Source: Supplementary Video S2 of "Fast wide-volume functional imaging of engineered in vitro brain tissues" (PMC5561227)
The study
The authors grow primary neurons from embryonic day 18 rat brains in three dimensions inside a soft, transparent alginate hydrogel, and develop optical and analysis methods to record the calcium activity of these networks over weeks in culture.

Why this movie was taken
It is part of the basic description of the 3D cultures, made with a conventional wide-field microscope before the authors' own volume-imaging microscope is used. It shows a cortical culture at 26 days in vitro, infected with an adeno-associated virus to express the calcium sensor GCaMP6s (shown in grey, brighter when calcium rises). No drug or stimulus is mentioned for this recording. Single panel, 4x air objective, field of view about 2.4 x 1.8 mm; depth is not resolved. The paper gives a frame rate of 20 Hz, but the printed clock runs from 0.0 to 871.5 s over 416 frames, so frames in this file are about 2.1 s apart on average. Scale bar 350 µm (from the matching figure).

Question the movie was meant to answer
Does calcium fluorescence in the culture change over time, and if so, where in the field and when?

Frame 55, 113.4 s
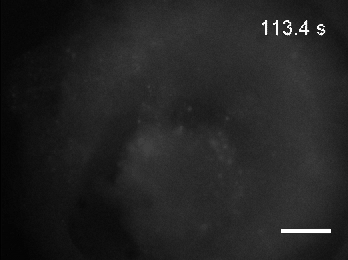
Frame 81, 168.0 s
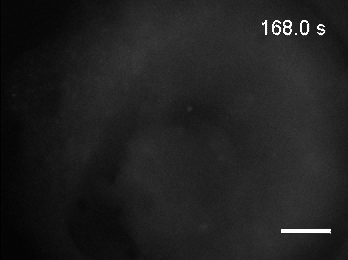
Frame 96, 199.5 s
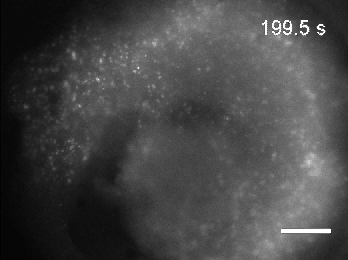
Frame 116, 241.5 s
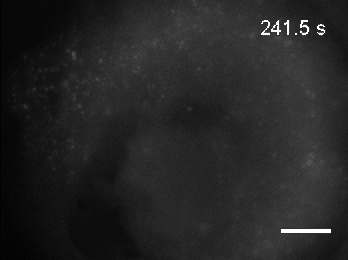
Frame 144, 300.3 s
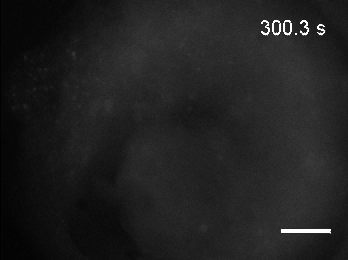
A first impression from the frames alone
One cell answers only the strong bursts, 30-50 s late, and then recovers over about 100 s. Seen: after the bursts starting at 92.4, 170.1 and 678.3 s, this cell brightens or becomes distinct while its neighbours dim, peaking at about 130-134, 198-212 and 724-737 s. It stays detectable long afterwards and is not visibly triggered by the weak events. After the first burst it is clearer at 123.9 s than at 113.4 s, although the haze has fallen, so unmasking alone does not explain that rise. Established: GCaMP6s decays over a second or more, far faster than this lag. Inference: the cell may integrate something that accumulates only in strong bursts, such as extracellular potassium, glutamate, ATP or a neuropeptide. It could be an astrocyte, microglia-like or progenitor cell with slow store release, or a neuron released late from inhibition. Three repeats at one position suggest a stable property. Only one such cell is clear, so it may be a rare type or simply the only one seen against a dark background.

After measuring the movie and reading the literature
One cell lights up after big bursts end
In a 3D rat brain-cell culture, one cell peaked late in all three of the largest network bursts, while its neighbours were already fading, and then took longer than most of them to dim.

What this cell is, and why it is late, cannot be tested in this movie: there is no marker, drug or cell shape. What can be tested is whether it really is late, and it is.

Most cells brighten within a few frames of a network burst and fade together. One cell in the dark patch peaks 19, 19 and 26-28 frames after the onsets of the three largest bursts (40, 40 and 55-59 s by the clock), and decays with time constants of 46-73 s against 12-20 s for the population. Of 18 sources measurable in all three bursts, it alone is late each time (1 of 18). It ignores 4 of 4 clean weak events. The position is fixed, and drift and clipping are excluded.

Falling haze does not simply reveal it. In burst 1 its raw brightness rises while its surroundings fall, which happens nowhere else in the field. In burst 3 raw brightness does not rise, so there the argument rests on two cells 4-5 pixels away that are seen at once while this one is not.

Several results limit the claim. Onset is a slow ramp in burst 1, and delayed only in the next two. In burst 2 the extra rise is small, and half-rise and steepest-rise timing do not single it out; 8 of 508 sources, counting it, peak as late or later. In burst 3, 39 of 230 sources decay as slowly. A different group lights up after burst 2, ten cells together at 244 s, once; it is visible in the paper's Fig 1g. In S4, 0 of 145 unclipped sources have an equivalent half-rise lag.

An astrocyte is slightly favoured: the promoter is not restricted to neurons (its breadth is established knowledge), and astrocytes are known to join strong discharges late. A late-firing neuron is nearly as likely, since some interneurons fire on after strong input and the rise in burst 3 is steep. Both are inference.

The clock is uncertain. Weak events halve in 6-13 s, against the 0.5-1.8 s the authors quote, and decay is about ten times slower than in S4, though Fig 4b shows long giant events. Lags in seconds may be overstated.

The nearest paper opened is PMC2854117. What is left as new is one unidentified cell with this behaviour in a drug-free 3D culture: a real curiosity, not a cell type.

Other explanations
1. A neuron firing late, about 40%: persistent (barrage) firing of an interneuron, release from inhibition, or drive from a small late subnetwork. For: steep rise in burst 3; ten cells switch on together at frame 117, so late ensembles exist here; barrage firing outlasts strong input, 35.6 s on average in piriform neurogliaform cells. Against: that group excludes this cell and appears in 1 of 3 bursts; burst 1 ramps at once.
2. Slow calcium handling in an overloaded or unhealthy neuron, about 8%. For: slow decay. Against: full return to baseline before burst 3 and a silent start to it.
3. Haze, ring or overlap artefact, about 5% overall, more for burst 2 alone, where the extra rise is small. For: values at peak haze depend on the fit. Against: raw rise in burst 1, and peak lags that agree over nine fits.
4. Microglia, progenitor or other, about 2%. Untested.

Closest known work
Nearest: PMC2854117 (opened, passages): astrocytes respond to seizure-like but not brief interictal discharges, including a delayed rise. Same: strong-only, late. Differs: slices and whole brain with convulsants, identified cells, many astrocytes. What is left as new is only one unidentified cell doing this repeatedly in a spontaneously active 3D culture.
PMC4471369 (opened, passages): about half of astrocytes show large calcium rises shortly after seizure-like events begin. Differs: many cells, low magnesium.
PMC3952511 (opened, passages): some interneurons integrate strong input and keep firing. Differs: patch recording.
PMC5561227 (source, opened): does not describe the cell in what I read.
PMC8153059, PMC7573570: listings only, not opened.

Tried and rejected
Drift, clipping and duplicate frames: rejected. Different cells in the three bursts: rejected by centroid. Unmasking by falling haze: rejected directly for burst 1, indirectly for 2 and 3. A first band-pass search gave dozens of late sources in bursts 2 and 3; with the joint fit only 9 of 508 and 5 of 230 peak 19 or more frames late. 'Only one late cell' is rejected for single bursts, and kept only for all three (1 of 18). Late second peaks in S4 mostly involve clipped sources (1.5% of pixels saturated); 4 of 145 unclipped sources still peak at 4 s or later, but with early half-rise.

